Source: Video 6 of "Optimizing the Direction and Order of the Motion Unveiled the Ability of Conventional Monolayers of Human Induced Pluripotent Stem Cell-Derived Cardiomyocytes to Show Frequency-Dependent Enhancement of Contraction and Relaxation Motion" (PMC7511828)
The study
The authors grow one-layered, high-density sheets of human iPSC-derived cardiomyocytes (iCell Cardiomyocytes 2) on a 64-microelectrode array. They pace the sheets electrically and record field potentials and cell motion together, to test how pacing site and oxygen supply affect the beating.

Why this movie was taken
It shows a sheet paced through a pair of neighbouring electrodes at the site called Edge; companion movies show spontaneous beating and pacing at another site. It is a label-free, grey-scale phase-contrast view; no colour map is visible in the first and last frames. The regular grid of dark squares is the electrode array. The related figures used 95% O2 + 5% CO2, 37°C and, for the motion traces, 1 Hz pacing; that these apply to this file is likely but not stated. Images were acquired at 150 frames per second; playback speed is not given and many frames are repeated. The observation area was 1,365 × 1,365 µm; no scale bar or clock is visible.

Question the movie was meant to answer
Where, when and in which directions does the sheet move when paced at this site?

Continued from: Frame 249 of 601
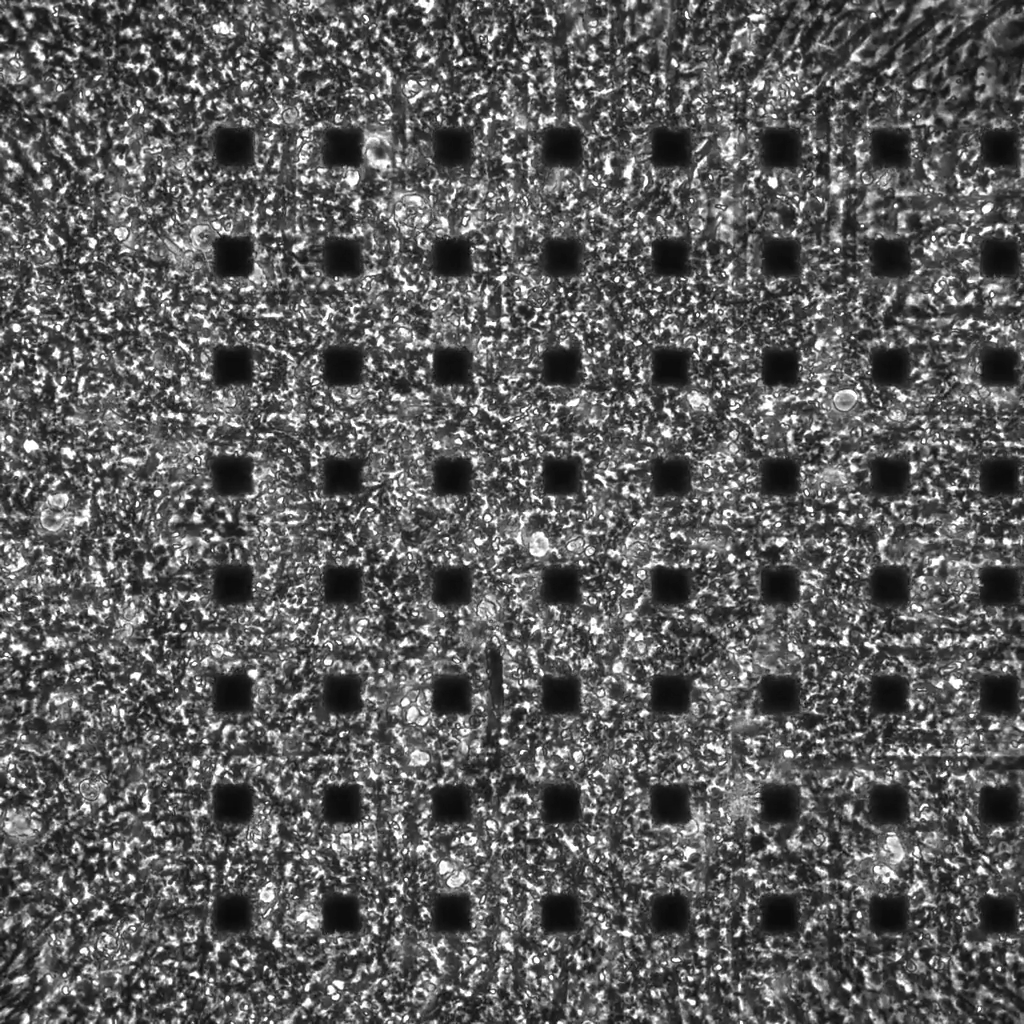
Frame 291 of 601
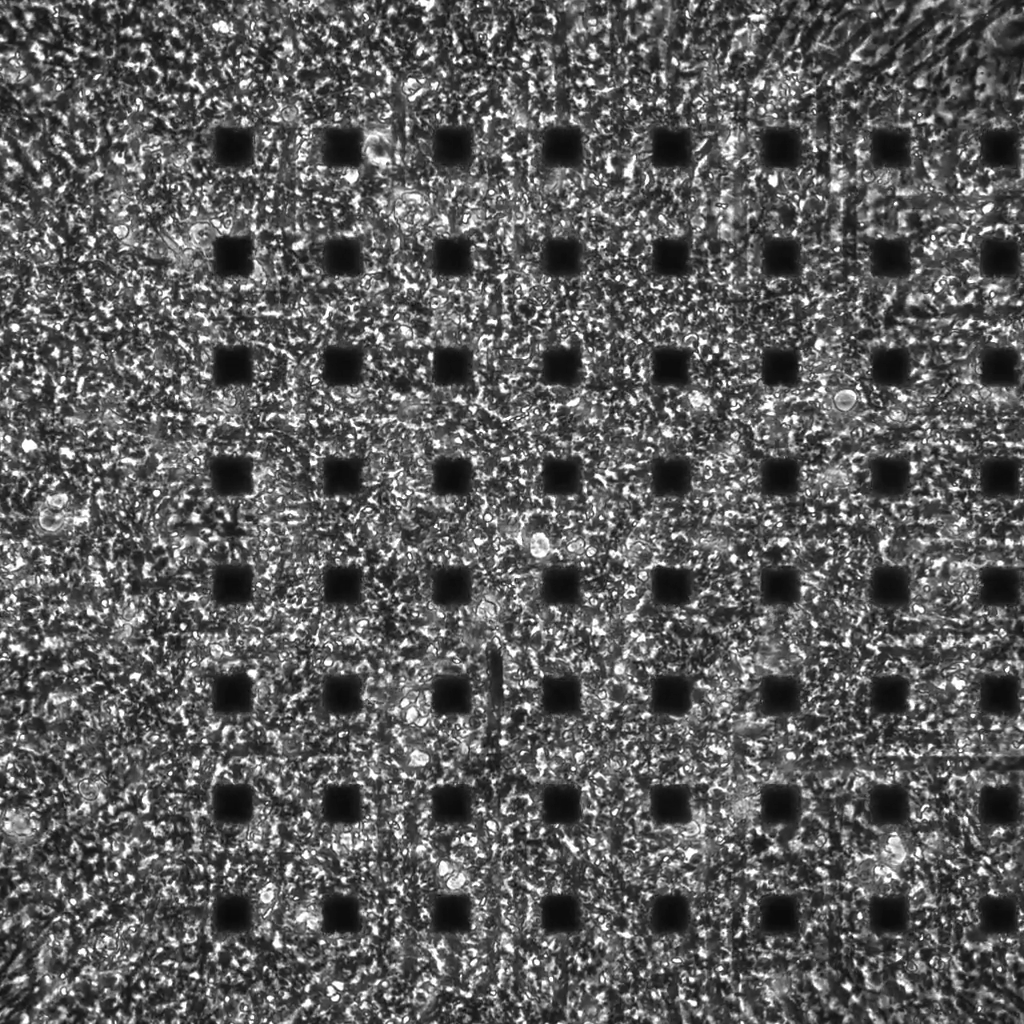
The sheet completes its third contraction and is moving outward past rest at the end of the interval. Displacement peaks near frame 267, at a median of about 1.5 µm, with the cells drawn toward the middle rows, and falls to about 0.4 µm by frame 287. At frame 291 the cells are displaced by about 0.7 µm in the opposite sense, away from mid-array. The quick change over the last few frames is therefore the late phase of a beat, not the start of one.

The order matches the two earlier beats: pull toward the corner, pull toward the middle, release, then outward movement. Relaxation in these cells depends on calcium removal and on the stretch of passive structures, and across a coupled sheet also on how evenly neighbours let go. Cells that slacken first can be stretched by those still pulling, which could produce the outward phase.

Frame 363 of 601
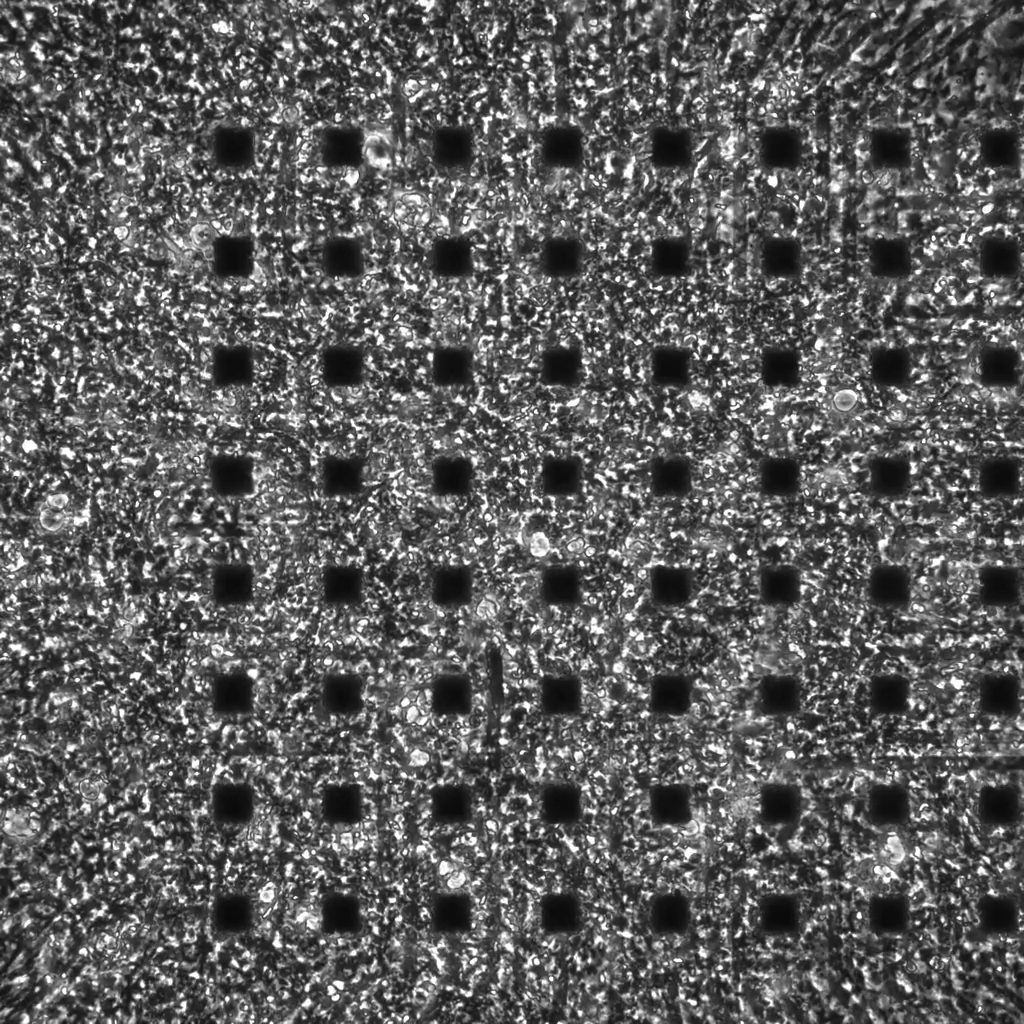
The sheet ends its third beat, rests, and begins a fourth. The outward displacement peaks near frame 297, at a median of about 1.1 µm, and is gone by about frame 315. The cells then lie still for about 45 frames, nearly 0.4 s if pacing is 1 Hz, with calcium low and few myosin heads on actin. At frame 363 a new shift of about 0.3 µm has begun, on schedule 120 frames after the last onset.

A steady diastole of this length lets the sarcoplasmic reticulum refill and the sodium channels recover before the next pulse, which helps each beat look like the one before. The likeness here is very close: movement patterns from one cycle to the next nearly superimpose. That suits stable pacing, but one recorded cycle shown repeatedly would look the same.

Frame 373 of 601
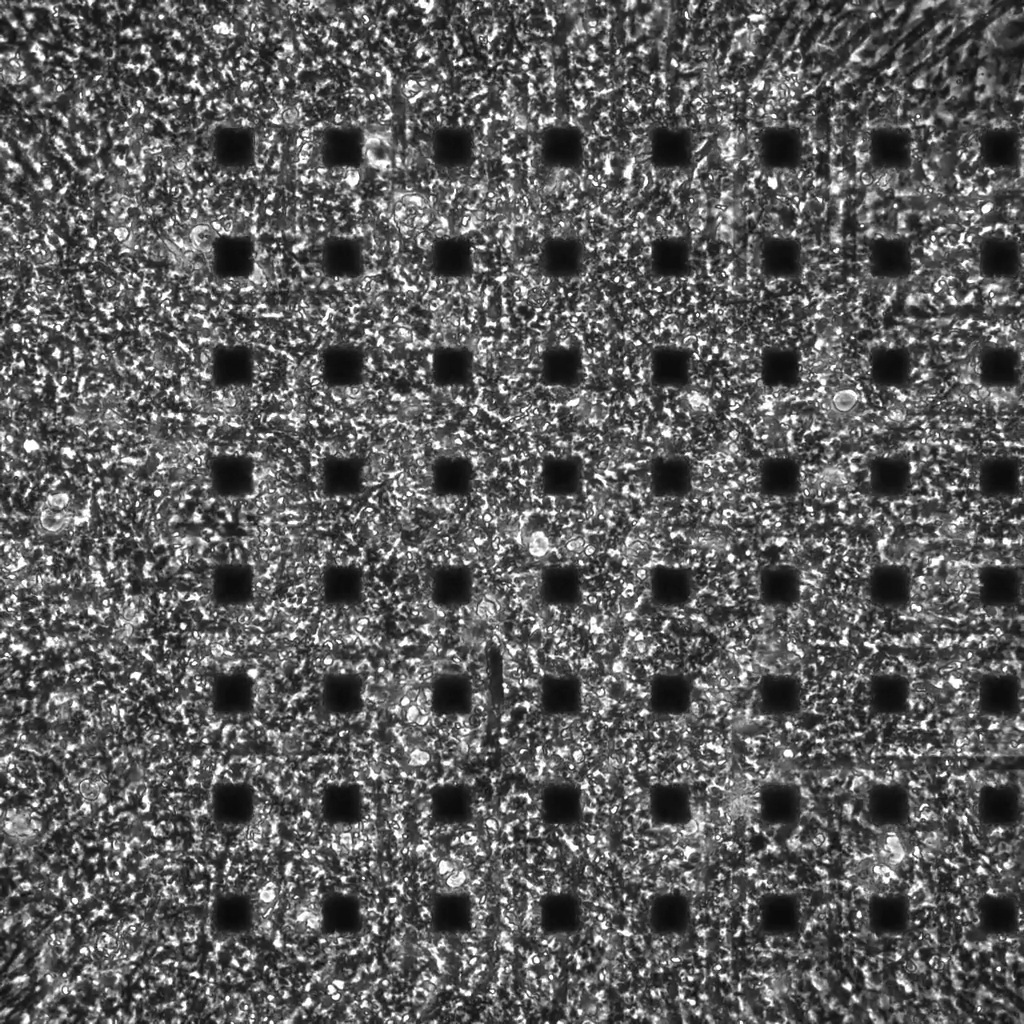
The sheet contracts for the fourth time, and this interval holds the fast rise. Median displacement grows from about 0.3 to 1.2 µm in ten frames, about 80 ms if pacing is 1 Hz. The whole field takes part, including cells beyond the array's fully visible outer column, which move inward by about a micrometre. The electrodes do not move.

The cells first pull toward the array corner nearest the dark strip. By frame 373 their meeting point has begun to shift toward mid-array, and cells beside the strip have already given back most of their first movement. Excitation spreads far faster than force develops, so all cells are probably active by now. The changing direction would then show force catching up in later-activated cells rather than a wave of contraction still crossing the field.

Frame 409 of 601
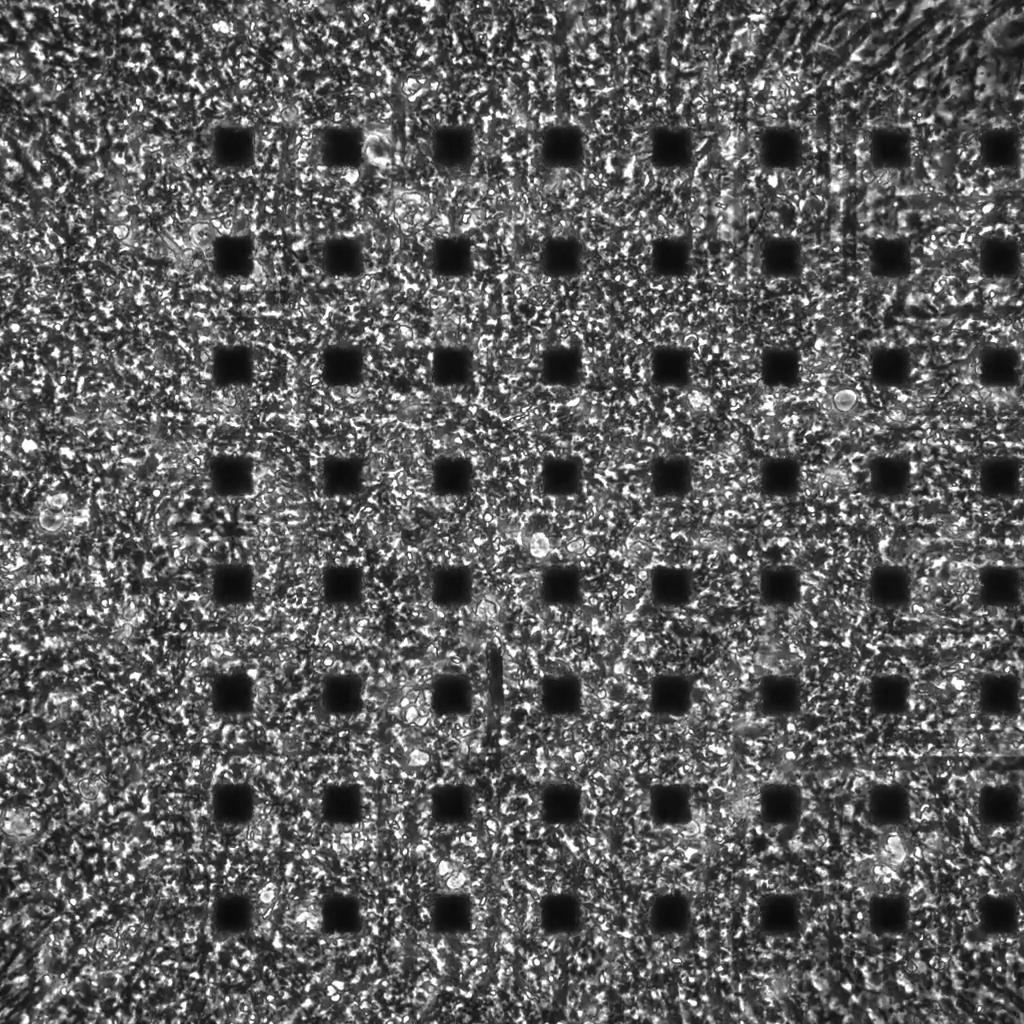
The sheet passes through the peak of its fourth contraction, relaxes, and just begins its outward phase. Displacement is greatest near frame 385, at a median of about 1.5 µm, with nearly all cells drawn toward the middle rows between the second and third columns. It falls to about 0.4 µm by frame 407, and at frame 409 cells among the inner electrodes are starting to move outward past rest.

Force is held for about 20 frames, roughly 0.15 s if pacing is 1 Hz, before it drops. A short hold followed by release is what a calcium transient of a few hundred milliseconds would give. The cells near the balance point hardly move, so stillness there is no sign of weak cells. Field potentials or a calcium dye would be needed to show whether they were activated as strongly as the rest.

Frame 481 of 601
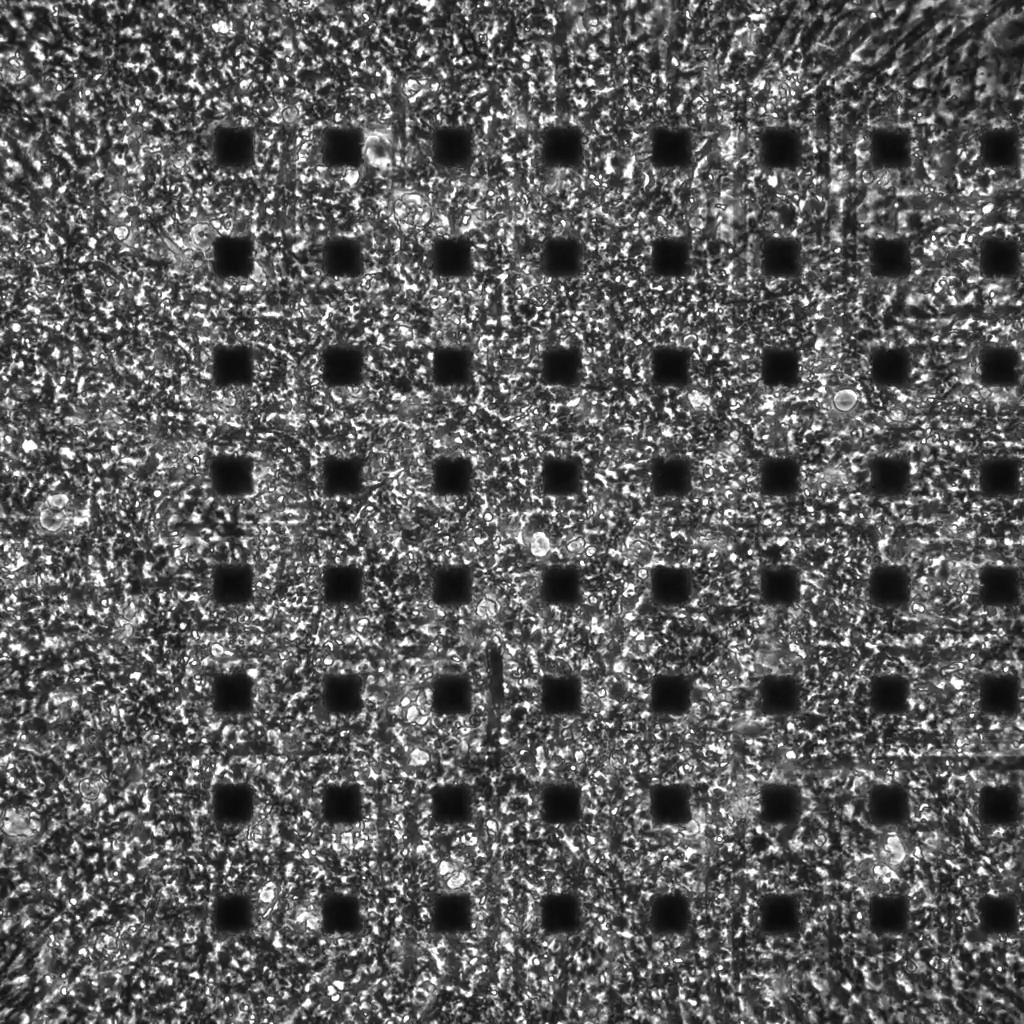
The sheet moves outward, returns, and rests through a full diastole. The outward phase peaks near frame 417, at a median of about 1.1 µm, strongest among the inner electrodes beside and beyond the dark strip, and is over by about frame 435. From then until nearly frame 481 the cells remain within about 0.1 µm of their resting places. A relaxed sheet, with calcium stored away and few crossbridges attached, is the simplest reading.

The rest lasts about 45 frames, more than a third of the 120-frame cycle, so beats do not fuse and each starts from the same length. At frame 481 the displacement is only about 0.1 µm; the next beat is due now. Return to the same positions after four beats also argues against creep or loss of attachment over this time, although the movie is short.

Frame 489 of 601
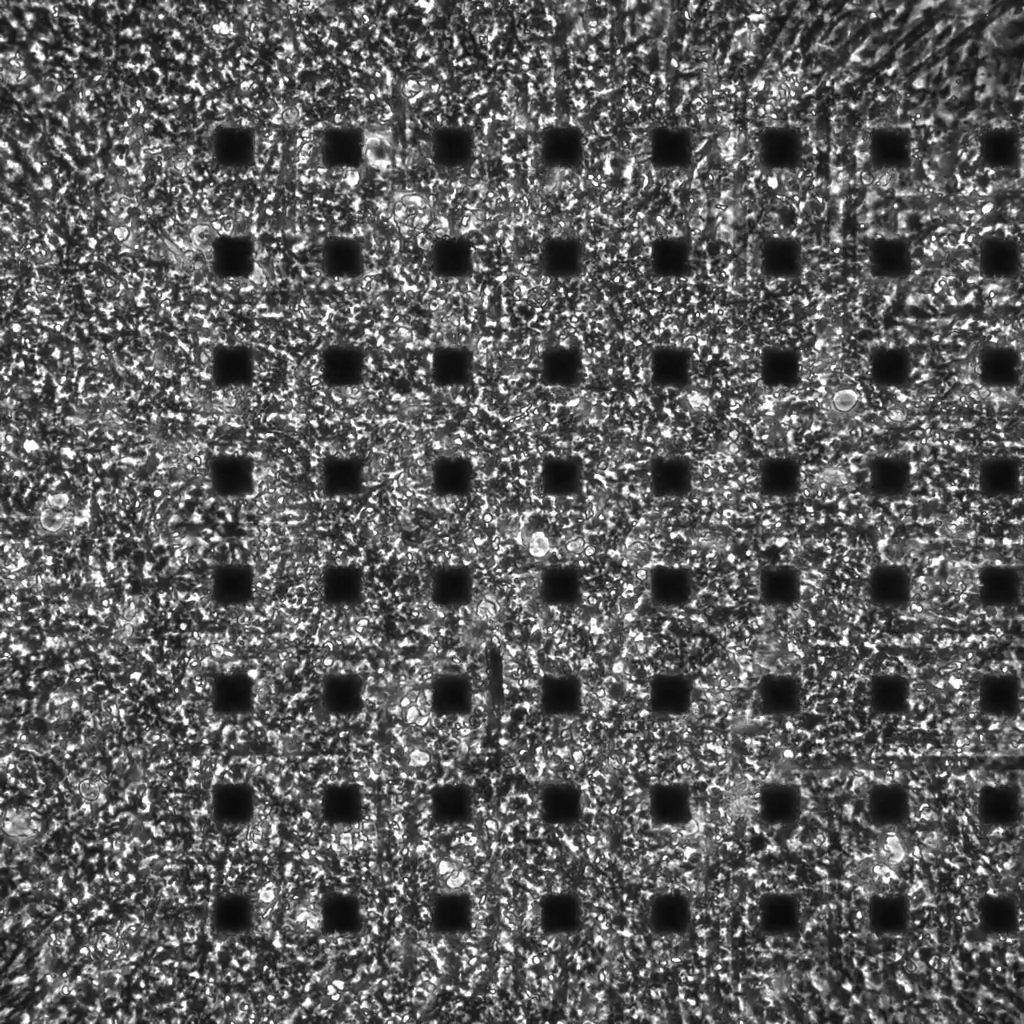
The sheet begins its fifth contraction. In eight frames, about 65 ms if pacing is 1 Hz, the median displacement rises from about 0.1 to 1.1 µm, and nearly every part of the field moves toward the array corner nearest the dark strip. Movement is not confined to the inner electrodes: cells outside the outer column move inward at the same time.

The onset falls 120 frames after the fourth, and the first pull has the same direction as in every earlier beat. A fixed starting point is what a fixed stimulus would impose. In the companion movie paced at the other site, the sheet first converges on a point among electrodes about 0.8 mm away, so the opening direction follows the pacing site and is not simply built into the sheet. The Edge pair therefore probably lies near the corner seen here.

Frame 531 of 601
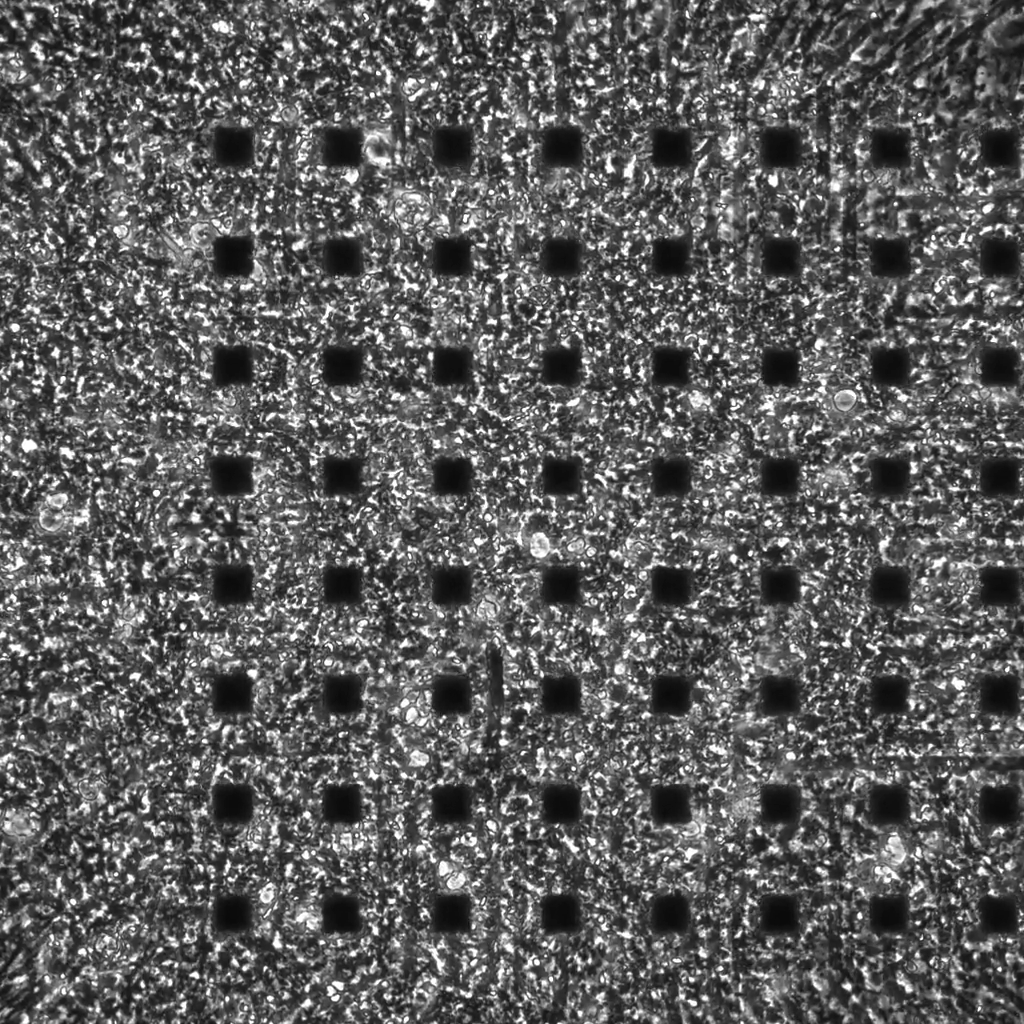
The sheet carries its fifth contraction to its peak, relaxes, and moves outward again. Displacement reaches a median of about 1.5 µm near frame 505, with the meeting point once more at the middle rows. It falls to about 0.4 µm by frame 527 and then reverses, so that at frame 531 the cells lie about 0.7 µm outside their resting places.

The plateau looks almost the same whichever site is paced: in the companion movie from the other site, the displacement at this phase matches this one closely, and spontaneous beats converge on the same region. So the pacing site sets how the contraction opens, while the sheet's own layout of force, cell alignment and anchorage sets how it ends. The outward phase differs more between sites, being nearly twice as large here, which suggests that the order of relaxation also depends on the pacing site.

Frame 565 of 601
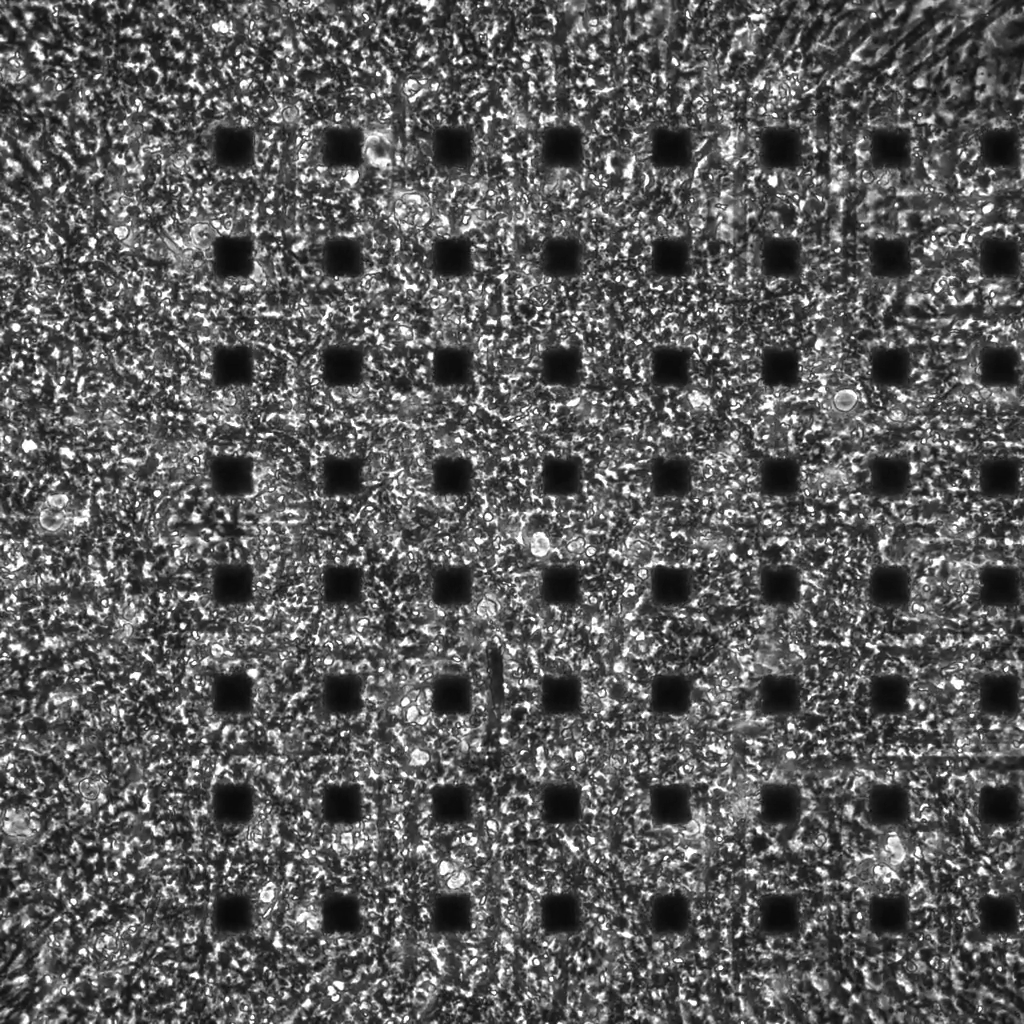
The sheet finishes its fifth beat and comes back to rest. The outward displacement peaks near frame 537, at a median of about 1.1 µm, strongest among the inner electrodes beside and beyond the dark strip, and then fades as tension evens out across the field. By about frame 555 the cells are nearly home, and at frame 565 they lie within 0.1 µm of where they were before the beat.

The five onsets come at an even 120-frame spacing, so the sheet follows a steady 1:1 rhythm with no dropped or extra beat, as expected if every pulse is captured. Its return to the same shape shows elastic recovery with little slip at the attachments. Cells here use the rest to clear calcium and refill the sarcoplasmic reticulum, though neither is visible without a dye.

